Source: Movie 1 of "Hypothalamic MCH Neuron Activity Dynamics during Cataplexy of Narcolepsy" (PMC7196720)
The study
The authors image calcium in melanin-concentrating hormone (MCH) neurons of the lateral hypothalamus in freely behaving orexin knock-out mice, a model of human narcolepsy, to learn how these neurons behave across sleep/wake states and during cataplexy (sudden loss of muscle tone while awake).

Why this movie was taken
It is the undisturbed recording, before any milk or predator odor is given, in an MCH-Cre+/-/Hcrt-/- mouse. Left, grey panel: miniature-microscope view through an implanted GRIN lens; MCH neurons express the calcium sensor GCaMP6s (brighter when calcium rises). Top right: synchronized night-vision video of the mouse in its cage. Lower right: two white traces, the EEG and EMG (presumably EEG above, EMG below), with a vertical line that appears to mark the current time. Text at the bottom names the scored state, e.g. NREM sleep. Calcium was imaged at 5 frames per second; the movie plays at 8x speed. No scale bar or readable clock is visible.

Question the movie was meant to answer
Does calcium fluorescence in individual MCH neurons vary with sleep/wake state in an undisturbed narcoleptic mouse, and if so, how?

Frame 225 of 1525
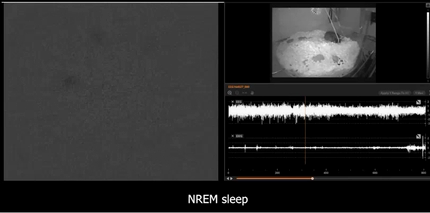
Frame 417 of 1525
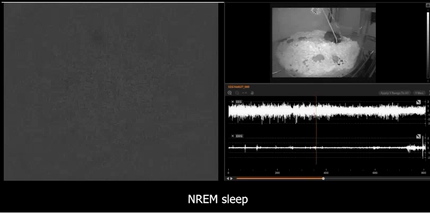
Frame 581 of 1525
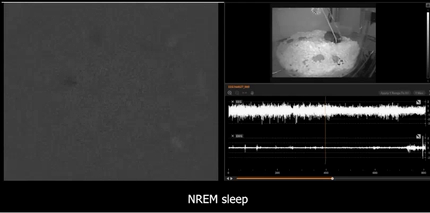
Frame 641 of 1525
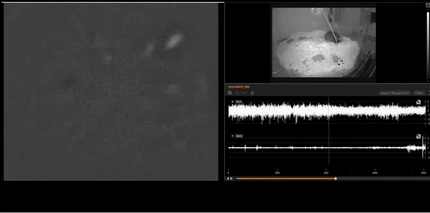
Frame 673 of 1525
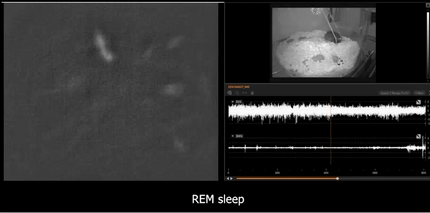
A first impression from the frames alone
NREM bouts recur and strengthen toward REM, possibly a slow rhythm that escalates into the transition. Seen: the outer neuron is barely visible at 178, weak at 351, clear at 481 and 568, and among the brightest cells at 641 as the NREM label goes. By the earlier notes, bouts came near 0.4 min, 1 min and 1.4 min, then more closely before 2.1 min. Established: mouse NREM sleep has infraslow fluctuations over tens of seconds, in noradrenergic tone and spindle-band EEG power, which shape when REM can begin. Inference: this cell may be released during permissive phases, with each giving more activity as REM pressure builds. Few events in one animal could also be chance.

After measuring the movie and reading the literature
Three sleep neurons burst together before REM
In about two minutes of non-REM sleep before one REM episode in one narcoleptic mouse, 3 of 15 mapped MCH neurons brightened together in repeated bouts that became more frequent and mostly larger, but one episode cannot show a sleep rhythm or its cause.

What cannot be tested comes first. The reader proposed a slow NREM rhythm that escalates into REM. That needs raw EEG, many NREM episodes ending in REM or in waking, and more animals. The movie has one episode, and its EEG is a drawing with about 4 seconds per pixel. The substitute tests against drawn EEG and EMG were not significant. The other two movies contain no labelled NREM-to-REM transition.

What is seen is solid but narrow. MCH neurons are regarded as REM-active cells that are quiet in NREM. Here, 3 of the 15 mapped neurons (two scored REM-ON, one AW-ON by the authors) brighten together in recurring bouts during NREM, beyond anything in 60 blank patches; a fourth does so weakly and eleven do not. The three lie well apart, and every pair is correlated after removal of the slow trend (rho about 0.7). One neighbour, the left REM-ON cell, darkens during the bouts, so this is not a field-wide signal.

The activity also grows. The outer cell's bouts peak at 6, 4, 10, 17 and 14 grey levels, then 34 as the NREM label goes. It is active 16% of the time in early sampled NREM, 62% in the middle and 86% at the end, and the other two cells rise alike. The rise over time beats surrogate traces with the same slow content in all three cells (p 0.002-0.016). Bout size alone is weaker: p=0.017 with the transition bout, 0.067 without it. Because the cells move together, this is one series, not three replicates.

Rhythm is doubtful. Bouts come 14-27 seconds apart and do not steadily close up. A 27-second repeat exceeds noise in two of the three cells but not the third, and is faster than the roughly 50-second rhythm in published abstracts. EMG blips fall in calcium troughs four of four times, but a blank patch correlates with EMG more strongly.

The paper treats NREM as baseline. Figure 2B shows two small bumps just before REM and no comment on them in the passages read. Figures 1 and 3 add nothing on this.

The nearest opened work shows infraslow activity rising before REM in the brainstem; another brainstem study found no such build-up in its REM-on cells. What is left as new is a possible early-active minority among MCH neurons. Cause, REM pressure and rhythm remain untested.

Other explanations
1. Chance: sparse co-active transients happening to grow in one episode (30%). For: one episode, 5-6 bouts, size p 0.067 without the last. Against: phase-surrogate p 0.002-0.016, though the three cells form one series.
2. Gradual drift into REM, or late scoring, with no rhythm (40%, overlaps). For: active fraction rises steadily and the last bouts merge into REM. Against: full returns to baseline near frames 390-435 and 530-558.
3. Pacing by twitches or micro-arousals (25%, overlaps). For: calcium low at 4 of 4 EMG blips. Against: shift p 0.07-0.10; a blank disc also correlates.
4. Motion, neuropil, bleaching or display (5%). Against: 60 blank discs do not reproduce it, panel mean flat after frame 31. For: the left cell's darkening is unexplained and could be background subtraction; compression may hide weak early signal.

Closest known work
Nearest opened: PMC13270127 (passages), brainstem Neuropixels: infraslow component rises before NREM-to-REM; REM-on firing diverges about 50 s before. Same: slow fluctuation in REM-on cells strengthening into REM. Left as new: its apparent counterpart in 3 MCH cells of an orexin-null mouse, without proof that it is infraslow.
PMC5783937 (passages): vlPAG REM-off GABA cells decline before REM; REM-on cells there showed no consistent change, which is against a general rule.
PMC13251967 (passages): MCH photometry, lowest in NREM; no pre-REM trend in passages read.
PMC8019804 (passages): review of MCH miniscope work (Blanco-Centurion 2019; original not found).
PMC12454320 (passages): review; MCH stimulation at NREM onset increases NREM-to-REM transitions.
PMC8752505: tried, not in collection. PMC11968106, PMC13524380: abstracts only.

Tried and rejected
Against the reading: 11 of 15 cells do not carry the bouts and the left cell darkens; bout 2 is smaller than bout 1, and bout 5 than bout 4; size trend p 0.067-0.117 without the transition bout; periodicity p 0.42 in the lowest cell; EMG and EEG coupling not significant, and a blank disc correlates more with EMG; Movie 2 quiet stretch shows no common rise. Order at the transition (outer and down at frame 628, before edge 640, right and top 652, left 673) is one event with no test, so not claimed as a lead. Top1 rank rho of 1.0 rests on signals near noise. Display gain, drift and bleaching were rejected by flat panel mean and blank discs.

